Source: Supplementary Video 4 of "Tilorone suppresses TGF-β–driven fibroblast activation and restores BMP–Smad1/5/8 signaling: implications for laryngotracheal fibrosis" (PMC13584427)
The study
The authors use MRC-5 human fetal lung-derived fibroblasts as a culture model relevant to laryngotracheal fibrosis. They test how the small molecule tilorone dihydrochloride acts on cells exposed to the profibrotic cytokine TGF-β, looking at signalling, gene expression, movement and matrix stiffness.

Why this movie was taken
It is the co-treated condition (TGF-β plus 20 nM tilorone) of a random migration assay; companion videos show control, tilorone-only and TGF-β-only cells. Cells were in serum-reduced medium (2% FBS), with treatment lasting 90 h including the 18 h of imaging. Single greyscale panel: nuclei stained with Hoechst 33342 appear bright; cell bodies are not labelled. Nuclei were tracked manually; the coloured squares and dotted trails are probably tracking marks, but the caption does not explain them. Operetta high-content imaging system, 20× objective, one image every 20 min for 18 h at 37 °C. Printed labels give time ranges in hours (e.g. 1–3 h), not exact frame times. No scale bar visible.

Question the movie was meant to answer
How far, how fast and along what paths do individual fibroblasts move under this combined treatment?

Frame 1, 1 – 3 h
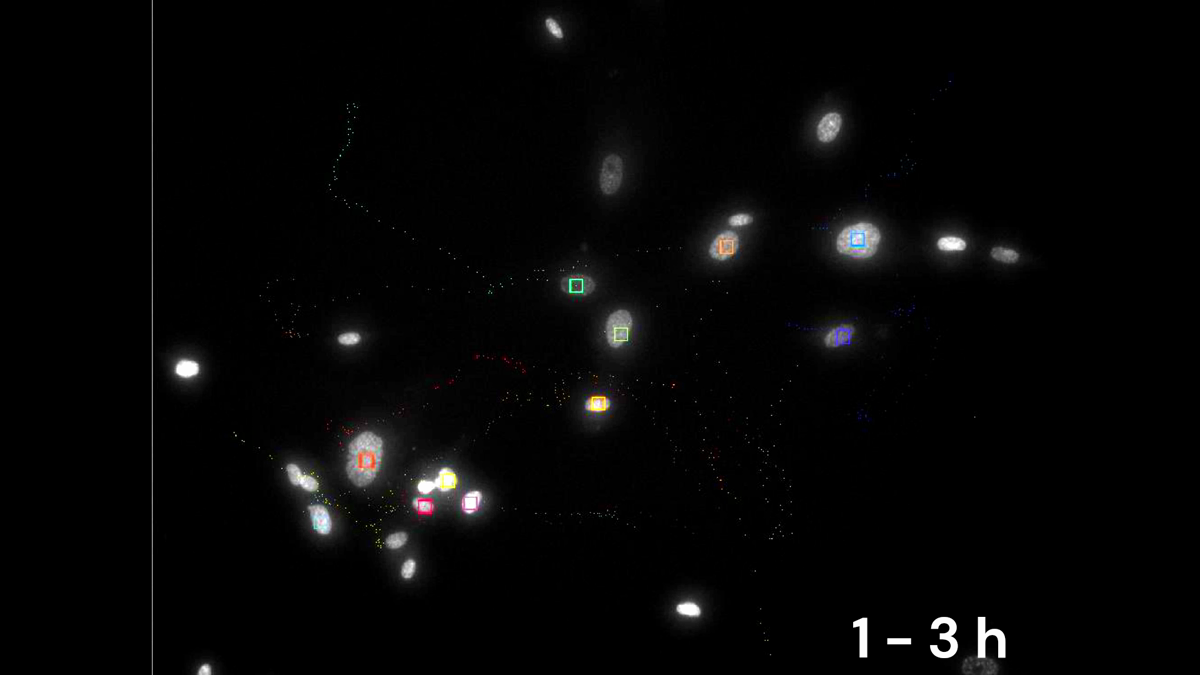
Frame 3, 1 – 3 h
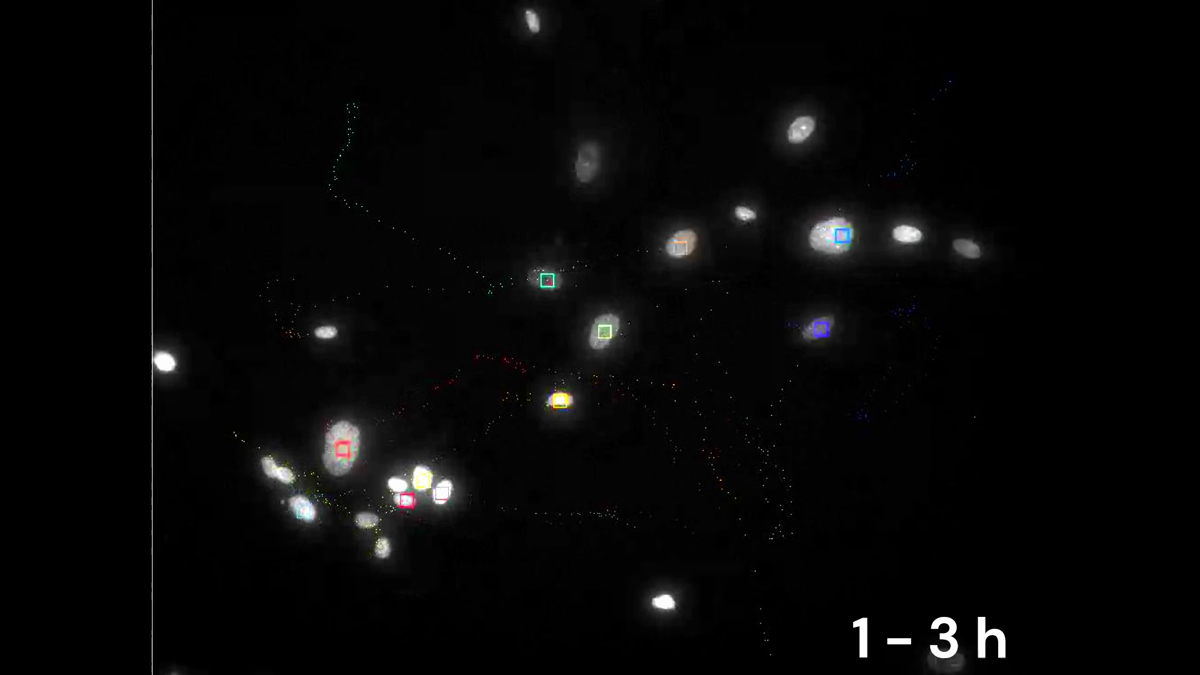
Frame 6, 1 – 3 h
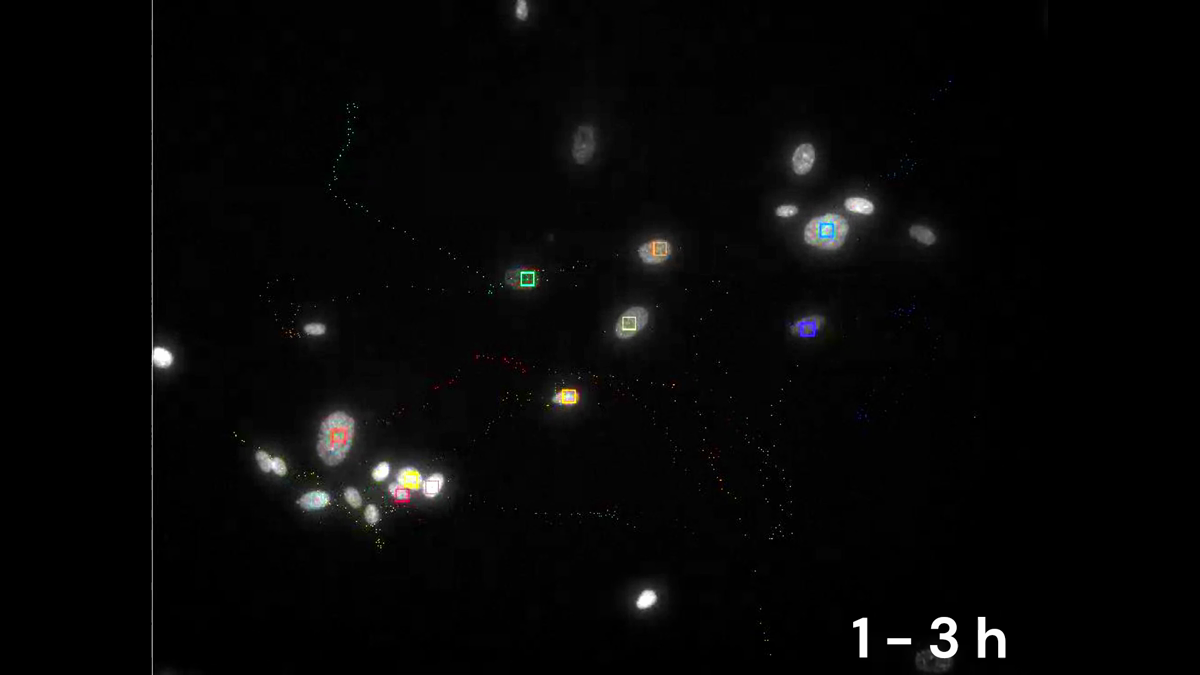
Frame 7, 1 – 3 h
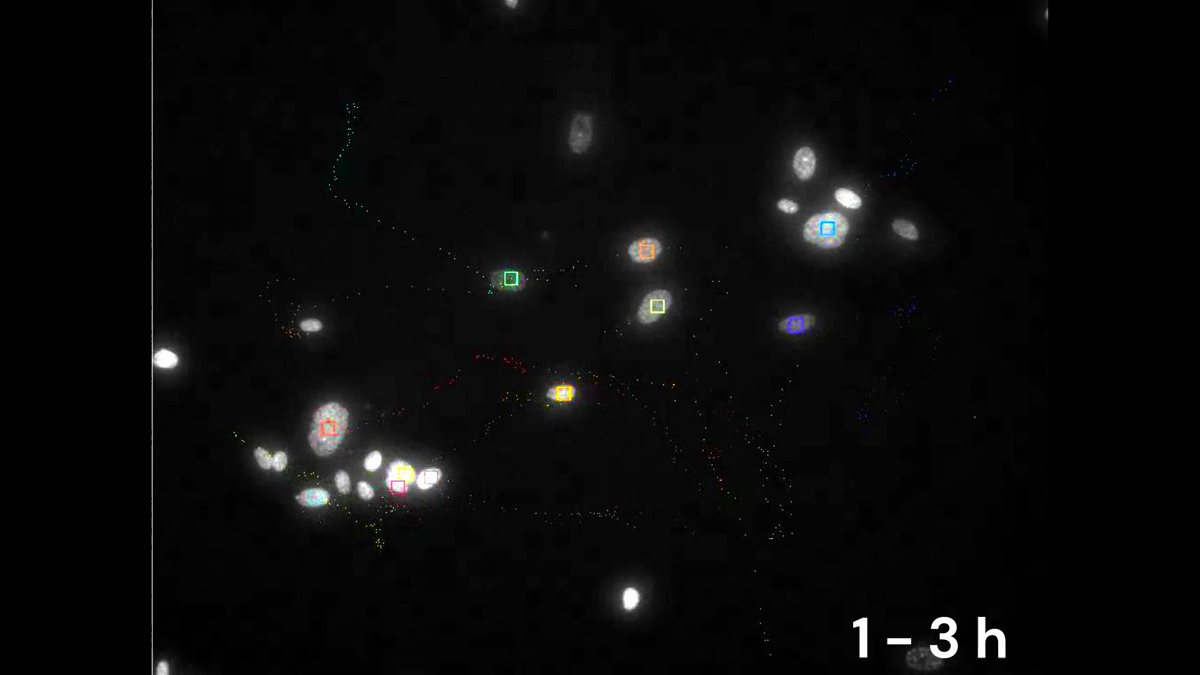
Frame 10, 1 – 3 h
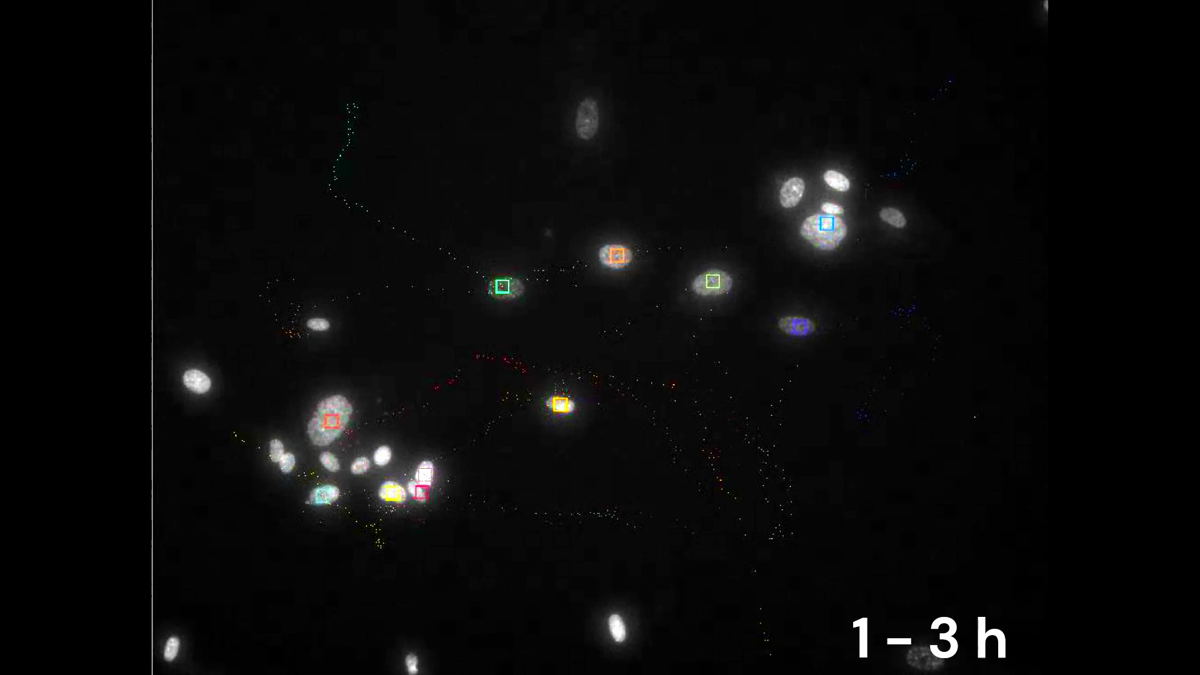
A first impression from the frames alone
The large nucleus turns one way through about half a revolution. Seen: the long axis starts near upright, leans one way by frames 11-33, lies flat by about frames 46-55, leans the opposite way by 63-70 and is near upright again at 77. By eye, every clear change is clockwise as displayed, giving about 180 degrees in total. The notes mention only separate turns. Inference: the cell may reorient in a sustained, possibly chiral way, by actomyosin torque or dynein-driven nuclear rotation, instead of jittering randomly. Nuclear rotation and actin chirality in fibroblasts are known from other work. One nucleus cannot establish handedness.

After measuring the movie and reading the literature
One large fibroblast nucleus turns in bursts
Over 18 hours one large fibroblast nucleus turned about 150 degrees clockwise in three bursts with pauses and small back-swings between them, and three nuclei in two companion movies turned about as far, one of them the other way.

What cannot be tested comes first: with only DNA stained, this movie cannot show whether the whole cell turned or the nucleus spun inside it, nor what force did it.

A migrating fibroblast that repolarises usually turns its nucleus. The question was whether the large nucleus does more, turning steadily one way as if handed. The turning itself is real. Across 54 images 20 minutes apart, the long axis goes from 78° to -72°, about 150° clockwise as displayed, less than the half revolution read by eye. Chromatin texture rotates by the same angle as the outline in the first two bursts and in parts of the last. It disagrees in three intervals and is weak in the dim late frames.

The turning is not sustained. Bursts of about 35°, 42° and 57°, each lasting one to three hours, make up nearly all of it. For some six hours between the first two, the axis swings back and forth by about 12° without progress.

Comparable turns occur elsewhere. Among 27 long tracks in the other three movies, three nuclei pass the same texture test: +135° and -155° with tilorone alone and -125° with TGF-β alone. A fourth candidate failed and was dropped. None of the six long control tracks turned so far. Without the large nucleus, 142 segments divide 74 clockwise to 68 counterclockwise (p=0.40). The co-treated field leans clockwise with all segments (p=0.03), but not among cleaner ones (8 of 15, p=0.39).

One measurement goes partly against the ordinary reading. A random-sign model makes a net turn of 149° expected in 4-5% of 18-hour tracks using all segments, but in only about 0.5% using the strictest set. That set discards true large turners, and this nucleus was picked by eye from about 22 detected per image, so the result neither establishes nor excludes some persistence.

Alignment with travel explains part. Nuclear axes lie along the path in all four movies, and here roughly in frames 23-53. The start and the last burst do not fit.

In the passages read, the paper measures only nuclear positions; its Fig. 4 could not be opened here. Reorientation of fibroblast nuclei towards the migration axis is known. Handed rotation is known from confined human fibroblasts, counterclockwise, and stationary Caco-2 cells, clockwise at about 50° per hour; this nucleus averages about 8° per hour. What remains new is one long angle trace. I commit to ordinary, intermittent reorientation (about 75%), with no support for chirality.

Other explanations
1. Chiral actomyosin swirling, about 4%. For: human foreskin fibroblasts on islands rotate their nuclei with actin swirl. Against: that is counterclockwise, this is clockwise as displayed (mirroring unknown); pauses and reversals; 74 vs 68 segments. Untested: actin.
2. Clockwise bias special to TGF-β plus tilorone, about 3%. For: p=0.019 with all 26 segments (16 vs 10), 0.032 over 25 without this nucleus. Against: uncorrected for four movies; vanishes in cleaner segments (8 of 15 clockwise, p=0.39; 6 of 11, p=0.32); the largest value (-192°) is a small, nearly round nucleus under a square. One field.
3. Dynein-driven or other spin of the nucleus inside its cell, in bursts, about 15%. For: last burst out of line with travel; low P under the strict null. Untested: needs a centrosome or cell-body label.
4. Outline deformation without chromatin turning, about 3%: contradicted by texture in the first two bursts; less certain in parts of the last.
5. Image or stage rotation: below 1%; other nuclei in the field turn both ways.

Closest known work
PMC5974301 (opened by keyword), the nearest: fibroblast nuclei make restricted in-plane turns so the long axis follows the future migration axis; it cites Levy and Holzbaur 2008 on dynein-driven nuclear rotation in motile fibroblasts (not found by search; not opened). Left as new: only an 18 h angle trace in MRC-5 cells.
PMC6432717 (opened by keyword): human foreskin fibroblasts on round islands rotate nuclei counterclockwise with actin swirl. Differs: confined, actin imaged, opposite sign.
PMC12387757 (opened by keyword): isolated Caco-2 nuclei all rotate clockwise at about 50°/h for more than 8 h; migrating cells excluded. Here the mean is about 8°/h.
PMC6373915 (opened by keyword): nuclear major-axis orientation in moving mouse fibroblasts on wrinkles; no one-way turns in the passages seen.

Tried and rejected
First multi-process segmentation printed nothing and was replaced. First texture mask hid too many pixels in dim frames and was relaxed. A fourth candidate large turner (TGF-β alone, -128° by ellipse) failed texture (-45°; its first 60° step is +15° by texture) and was dropped. The control's +145° track changes shape and leaves the field, dropped. The apparent clockwise lean of the main movie did not survive cleaner tracks. The tracker splits tracks, and only one 37-image piece of the large nucleus was in the pool; removing it changed little.

